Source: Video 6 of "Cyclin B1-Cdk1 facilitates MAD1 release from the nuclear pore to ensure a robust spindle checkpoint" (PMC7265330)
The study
The authors use human RPE1 cells with fluorescent tags on the endogenous genes to study how the mitotic kinase subunit cyclin B1 and the spindle checkpoint proteins MAD1 and MAD2 behave as cells enter mitosis. They compare parental cells with clones carrying a MAD1 point mutation (E53K/E56K).

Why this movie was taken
It shows the parental (normal MAD1) cells, for comparison with a mutant clone filmed the same way. Reversine (166 nM, a low dose that partly inhibits the checkpoint kinase MPS1) was added just before imaging. Four panels, left to right: cyclin B1-Venus (grey); Ruby-MAD2 (grey); RFP670-MIS12, which marks kinetochores (grey); merge of MAD2 (green) and MIS12 (red). Spinning disk confocal, one image every 2 min; 21 frames, no clock printed. Scale bar 5 µm.

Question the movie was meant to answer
Where are cyclin B1 and MAD2 relative to the kinetochores, and how does this change over time, in a parental cell going through mitosis with MPS1 partly inhibited?

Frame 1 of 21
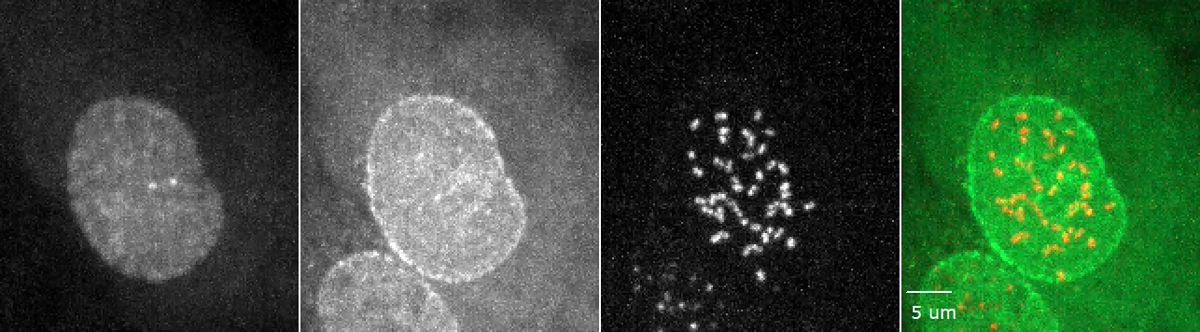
Cyclin B1-CDK1 drives this RPE1 cell into mitosis, while MAD1 and MAD2 provide the checkpoint that delays anaphase until chromosomes attach. In interphase, MAD1-MAD2 docks at nuclear pores through TPR. From other work, MPS1 helps release MAD1 from TPR and promotes its recruitment to unattached kinetochores, where MAD2 is converted into the form that inhibits APC/C-Cdc20 and so protects cyclin B1 and securin from destruction. MAD1 also binds cyclin B1 directly through a short acidic patch that includes E53 and E56 [PMC7298293]. With MPS1 partly inhibited, the movie tests whether normal MAD1 still lets cyclin B1 and MAD2 reach kinetochores, and how long cyclin B1 lasts.

The cell is in late prophase with its nuclear envelope still closed. Cyclin B1 has already moved into the nucleus, which is well above the cytoplasm, and its two bright foci are probably the centrosomes, only about 2 µm apart. MAD2 still lines the nuclear rim, as expected at pores, and fills the nucleoplasm; its few internal streaks may be envelope folds at the nuclear indentation. MIS12 marks many kinetochores, some as sister pairs. MAD2 averages only about 5% brighter on them than beside them, so kinetochore loading is faint at most, and cyclin B1 is not clearly concentrated on them. The neighbour has rim MAD2 but no detectable cyclin B1, so it is probably earlier in the cycle.

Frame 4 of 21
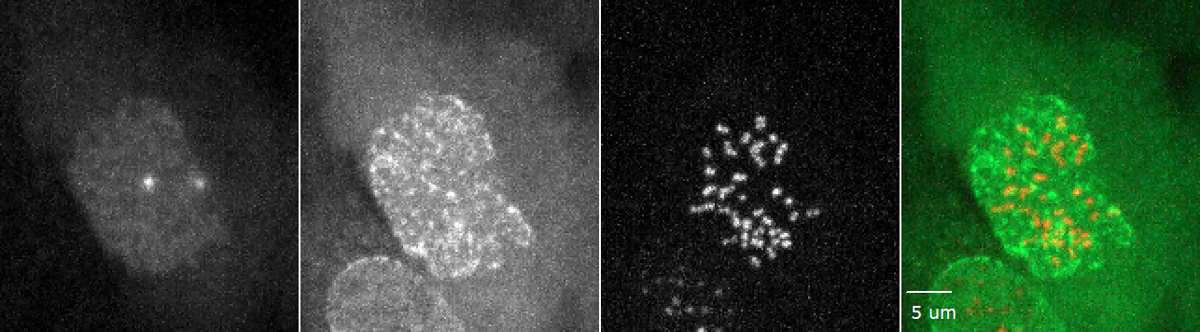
The cell moves from prophase into early prometaphase as its nuclear envelope breaks down. Cyclin B1 spreads out of the nucleus, whose excess over the cytoplasm shrinks steadily while the cytoplasm brightens slightly. This fits leakage and dilution better than destruction. Some excess remains in the nuclear region, so mixing is incomplete, perhaps slowed by membrane remnants.

The MAD2-lined envelope first buckles and its indentation deepens, then by now its smooth rim has broken into patches. In other cells, CDK1 phosphorylation dismantles pores and lamina while dynein on microtubules pulls the envelope apart. The cyclin B1 foci move from about 2 to nearly 6 µm apart and grow brighter, supporting their identity as separating, maturing centrosomes.

MAD2 now forms many puncta, but most do not clearly coincide with MIS12. They probably mix pore or envelope remnants with some early kinetochore recruitment. Cyclin B1 shows no distinct kinetochore signal yet. The neighbour's rim stays intact, so this disassembly is specific to the mitotic cell.

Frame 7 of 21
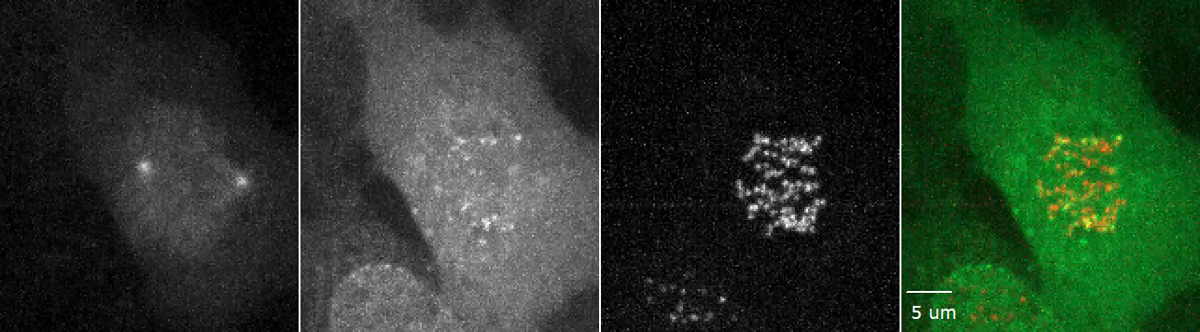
The cell builds a bipolar spindle and its chromosomes congress, while MAD2 passes from envelope remnants to a subset of kinetochores. The cyclin B1-marked poles move from about 6 to 11 µm apart. MIS12 kinetochores gather between them and line up in rows along the pole axis, as expected if microtubules are capturing and orienting sister pairs. The cell edge retracts from its neighbour, consistent with mitotic rounding.

The MAD2 patches fade progressively and lose their nuclear outline, so most earlier puncta were probably pore or envelope material. The few bright MAD2 foci left overlap MIS12, mainly at the kinetochores farthest from the pole axis. These are probably still unattached; the rest have either shed MAD2 or recruited little under partial MPS1 inhibition.

Cyclin B1 stays high at the poles and modestly enriched around the spindle, without distinct kinetochore foci. It shows no abrupt loss, so its wholesale destruction has not visibly begun.

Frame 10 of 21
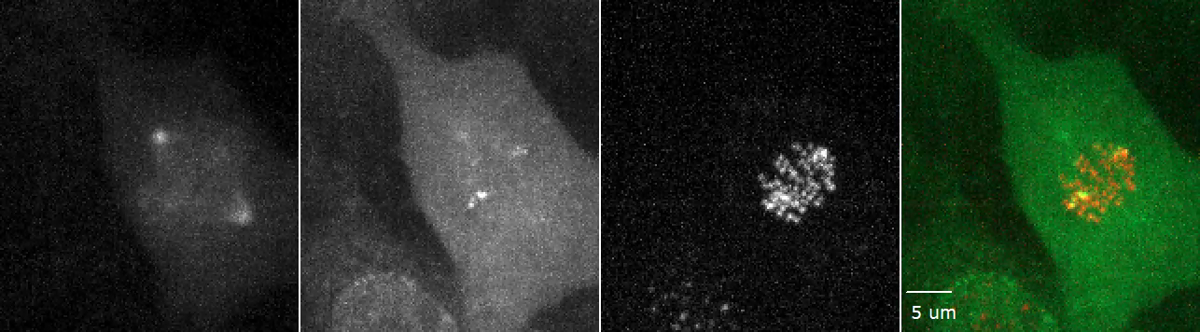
The spindle brings most kinetochores into a plate, and the checkpoint signal shrinks to the last few chromosomes. The cyclin B1-marked poles move only from about 11 to 13 µm apart, but the pole axis turns by roughly 35°. MIS12 kinetochores turn with it and compact into a band across that axis, as expected when sister pairs become bioriented.

MAD2 falls steadily from a dozen or so foci to a bright cluster at one edge of the plate and a weaker one at the opposite edge. The loss during alignment suggests attachment-driven release. The bright survivors suggest that the remaining MPS1 activity still supports MAD2 at poorly attached kinetochores. A faint MAD2 spot, about 25% above its surroundings, now lies at one pole, perhaps cargo stripped from kinetochores by dynein.

Cyclin B1 stays on the poles and dims slightly around the spindle, from slow turnover, mixing or bleaching. Faint patches near the MAD2-positive kinetochores are too weak to call recruitment. The cell has not entered anaphase.

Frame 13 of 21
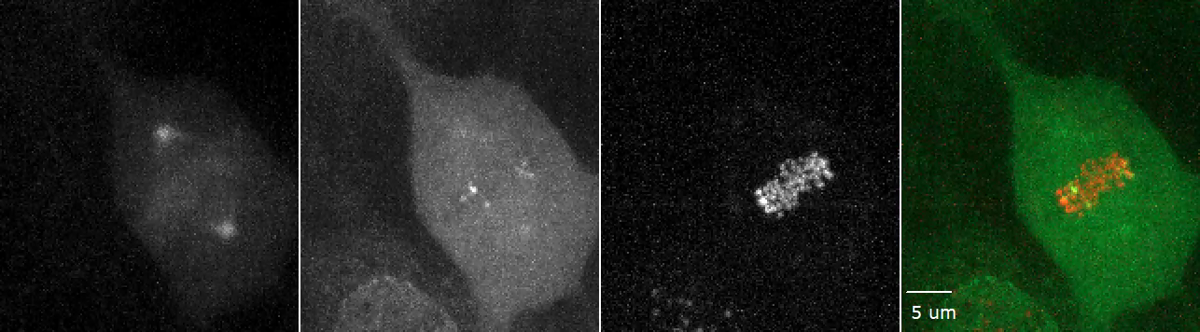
The spindle completes most of its chromosome alignment over these 6 minutes, taking the cell to a near-metaphase plate while a few kinetochores still carry checkpoint signal. The MIS12 kinetochores compact progressively from a band about 7 µm deep along the pole axis to about 4 µm, as expected when bioriented sister pairs settle at the equator. The cyclin B1-marked poles stay about 13 µm apart and turn by only another 10-15°, so the plate tightens without spindle elongation.

MAD2 does not vanish smoothly. Its foci near the two ends of the plate vary in brightness, leaving one bright focus and several weak ones. These kinetochores probably lack full attachment, and the remaining MPS1 activity can still keep MAD2 there. The MAD2 spot at the first pole weakens somewhat, while the other pole gains one, so by now both poles carry MAD2 about 20% above their surroundings. Delivery from kinetochores along the spindle could supply both, but the movie does not track the source.

Cyclin B1 persists at the poles and dims slightly around the spindle without clear kinetochore foci. The MIS12 mass remains a single plate, so anaphase has not begun. The cell's outline becomes more convex as rounding continues.

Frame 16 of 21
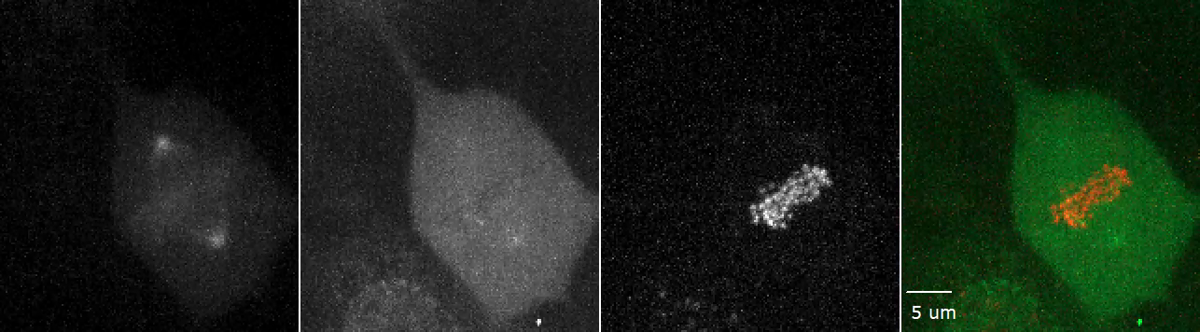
The cell brings its last stragglers into the metaphase plate and the visible checkpoint signal at kinetochores is nearly gone, so conditions for anaphase are now close. One or two MIS12 kinetochores first stick out toward one pole and carry MAD2 beside a few other positive foci. Those MAD2 foci then weaken, and as the plate evens out to about 3.5 µm deep, only faint spots remain. This order supports attachment, rather than reversine alone, as the trigger for MAD2 loss.

MAD2 persists at both spindle poles and brightens at the pole nearest those stragglers, from about 20% to 30% above its surroundings, overlapping its cyclin B1 signal, while the opposite pole weakens. The gain may be cargo that dynein has stripped from newly attached kinetochores, but MAD2 was at this pole before the stragglers lost theirs.

Cyclin B1 keeps both poles and a faint spindle haze. It goes on dimming at about 3% per frame, close to its pace during alignment, so slow turnover or bleaching is enough to explain it and rapid APC/C-driven destruction has not visibly begun. The poles stay about 12.5 µm apart and the MIS12 plate is unsplit, so sister chromatids have not separated.

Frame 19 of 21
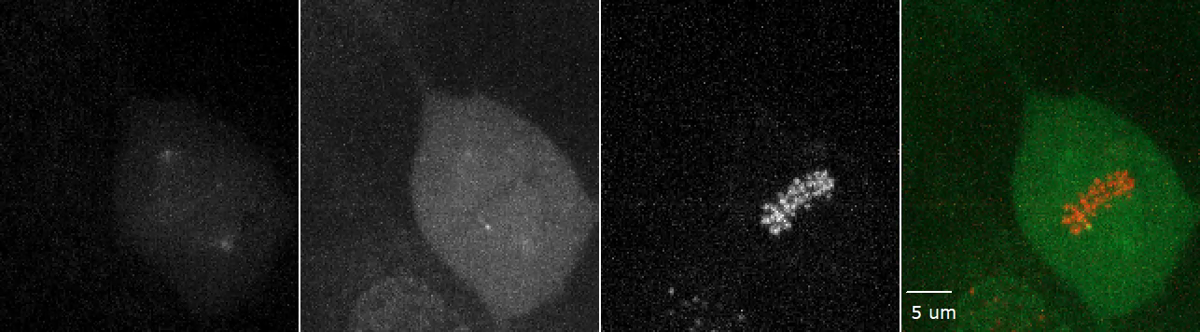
The cell holds its metaphase plate while cyclin B1 falls much faster than before, so APC/C-Cdc20 has probably begun destroying it. The spindle haze is nearly lost, the cytoplasm dims and the poles weaken, most clearly at the end. Spindle-region cyclin B1 loses about a third in 6 minutes, with the loss rising from about 3% to 10-14% per frame. Ruby-MAD2 falls by only about an eighth, as it does in the neighbour's nucleus, which argues against a general focus change. Bleaching at a steady exposure can add to the loss but should not make it accelerate.

Checkpoint silencing is not a clean switch. One weak MAD2 focus stays at the plate edge, almost vanishes, then brightens almost threefold in this single frame, overlapping MIS12. That kinetochore may have stayed poorly attached, or loosened and loaded MAD2 again, which would mean residual MPS1 activity still suffices; movement into the optical section could mimic this. MAD2 also brightens at both poles in this frame, while polar cyclin B1 keeps falling.

MIS12 kinetochores tighten to roughly 3 µm deep, and the poles wobble about 12 µm apart. The plate has not split, so anaphase has not started.

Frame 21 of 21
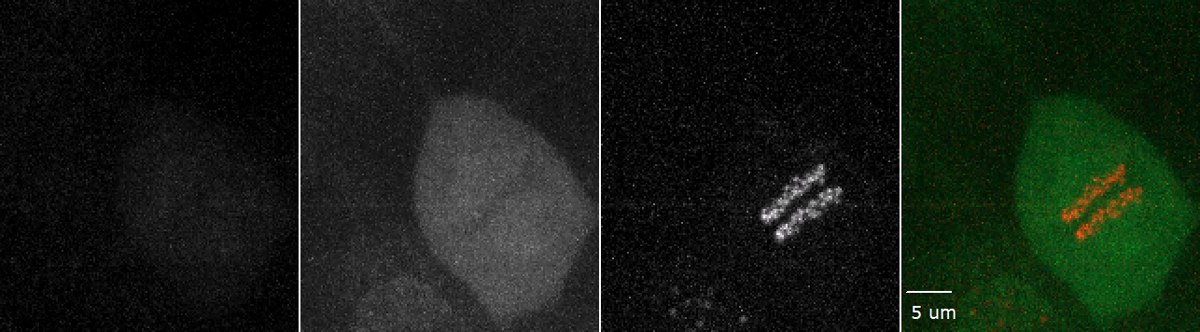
The cell commits to anaphase: sister kinetochores separate in one synchronous step once the last clear MAD2 focus is gone. MIS12 is still a single plate 2 minutes earlier, then forms two parallel rows about 2.5 µm apart with no obvious laggards, implying that separase has cut cohesin and microtubules are drawing the sisters poleward.

MAD2 leaves the plate edge before the split, so that kinetochore probably regained attachment, unless it left the optical section. Its diffuse pool persists, faintly excluded from the chromosomes. Cyclin B1 disappears from both poles, and its loss around the spindle quickens to about 20-35% per frame. As sisters part, roughly a third of the signal present 10 minutes earlier remains, so destruction is well advanced but not complete. This strengthens the earlier reading of APC/C-Cdc20 activity, which also removes securin and lowers CDK1 activity. In HeLa cells too, anaphase starts once most cyclin B1 is degraded [PMC4169584]. Since the decline began before the last MAD2 focus vanished, that weak signal apparently did not stop it.

Despite partial MPS1 inhibition, this parental cell thus reached anaphase roughly 35 minutes after envelope breakdown, with its visible chromosomes aligned. Cyclin B1 never clearly concentrated at kinetochores here, though weak recruitment may be undetected.

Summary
Cyclin B1-CDK1 drives mitosis, while MAD1-MAD2 at unattached kinetochores restrains APC/C-Cdc20. At 0 min the cell is in late prophase: cyclin B1 fills the nucleus and marks two probable centrosomes, and MAD2 lines the nuclear rim. The envelope opens by about 6 min and nuclear cyclin B1 spreads into the cytoplasm. By 12 min the cyclin B1-marked poles are about 11 µm apart, and MAD2 has passed from envelope remnants to a subset of MIS12 kinetochores. As kinetochores align (18-30 min), MAD2 shrinks to a few foci and then nearly vanishes, consistent with attachment silencing the checkpoint. Cyclin B1 dims by about 3% per frame until 30 min, then ever faster, reaching 20-35% per frame, although one MAD2 focus briefly brightens at 36 min. At 40 min sister kinetochores part synchronously with about a third of the 30-min cyclin B1 left. This acceleration fits APC/C-driven destruction of cyclin B1 and securin; steady bleaching may add to it but does not explain it. Low-dose reversine therefore left enough checkpoint activity for visible MAD2 recruitment, and the cell aligned its visible chromosomes before anaphase.

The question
The movie answers this partly. MAD2 is clear: it sits at the nuclear rim, with at most a faint excess at kinetochores (frame 1), then on a subset of kinetochores (frame 7), then on a few near the ends of the plate (frame 13). It is nearly gone at frame 16, brightens at one plate-edge kinetochore in frame 19, and shows no clear kinetochore focus at anaphase (frame 21). It also marks both poles from about frame 13, with varying strength. Cyclin B1 moves from nucleus and centrosomes to poles, spindle and cytoplasm, then falls steeply. It never clearly concentrates on MIS12 kinetochores, but spindle haze could hide weak recruitment.

Two companion movies of the same paper give context, one cell each. A parental cell without reversine (Video 1) already has bright MAD2 foci, with cyclin B1 foci at similar places, inside an unbroken nuclear rim, so the faint signals here suggest that reversine weakens early recruitment. A MAD1 E53K/E56K cell with reversine (Video 7) shows no lasting MAD2 foci at kinetochores, loses nearly all cyclin B1 and enters anaphase with lagging kinetochores about 10-12 min after envelope breakdown, against about 34 min here. This suggests that the MAD1-cyclin B1 contact matters most when MPS1 is weak, but single cells cannot establish it.

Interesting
1. MAD2 brightens at one plate-edge kinetochore in frame 19, while cyclin B1 is already falling. Weak signalling from one kinetochore may not halt APC/C once it is active. In HeLa cells, forcing MAD1 back to metaphase kinetochores can stop cyclin B1 loss, and reversine lifts that block [PMC4169584], so the reversine here may be why the loss continued. I am moderately unsure, since the kinetochore could have moved into focus. Full-volume imaging with a non-degradable Venus reference, with and without reversine, would test this.

2. MAD2 gathers at both spindle poles from about frame 13 and peaks in frame 16 at the pole nearest the last stragglers. Dynein may be stripping checkpoint proteins along those kinetochore fibres. However, the mutant cell of Video 7 also has MAD2 at its poles when its kinetochores show none, so polar MAD2 need not mean recent stripping. The spots are clear, their source a guess. Photoactivating kinetochore MAD2, or disrupting Spindly, would test it.

3. Kinetochores far from the pole axis keep MAD2 early (frame 7), and the later survivors lie near the plate ends (frame 13). Peripheral chromosomes may attach late because fewer microtubules reach them; in other human cells, chromosomes at the nuclear periphery also meet the spindle less efficiently [PMC13258745]. I am fairly confident of the pattern in this cell, but not that it is general. Tracking individual kinetochores in many cells, with a microtubule label, would test it.

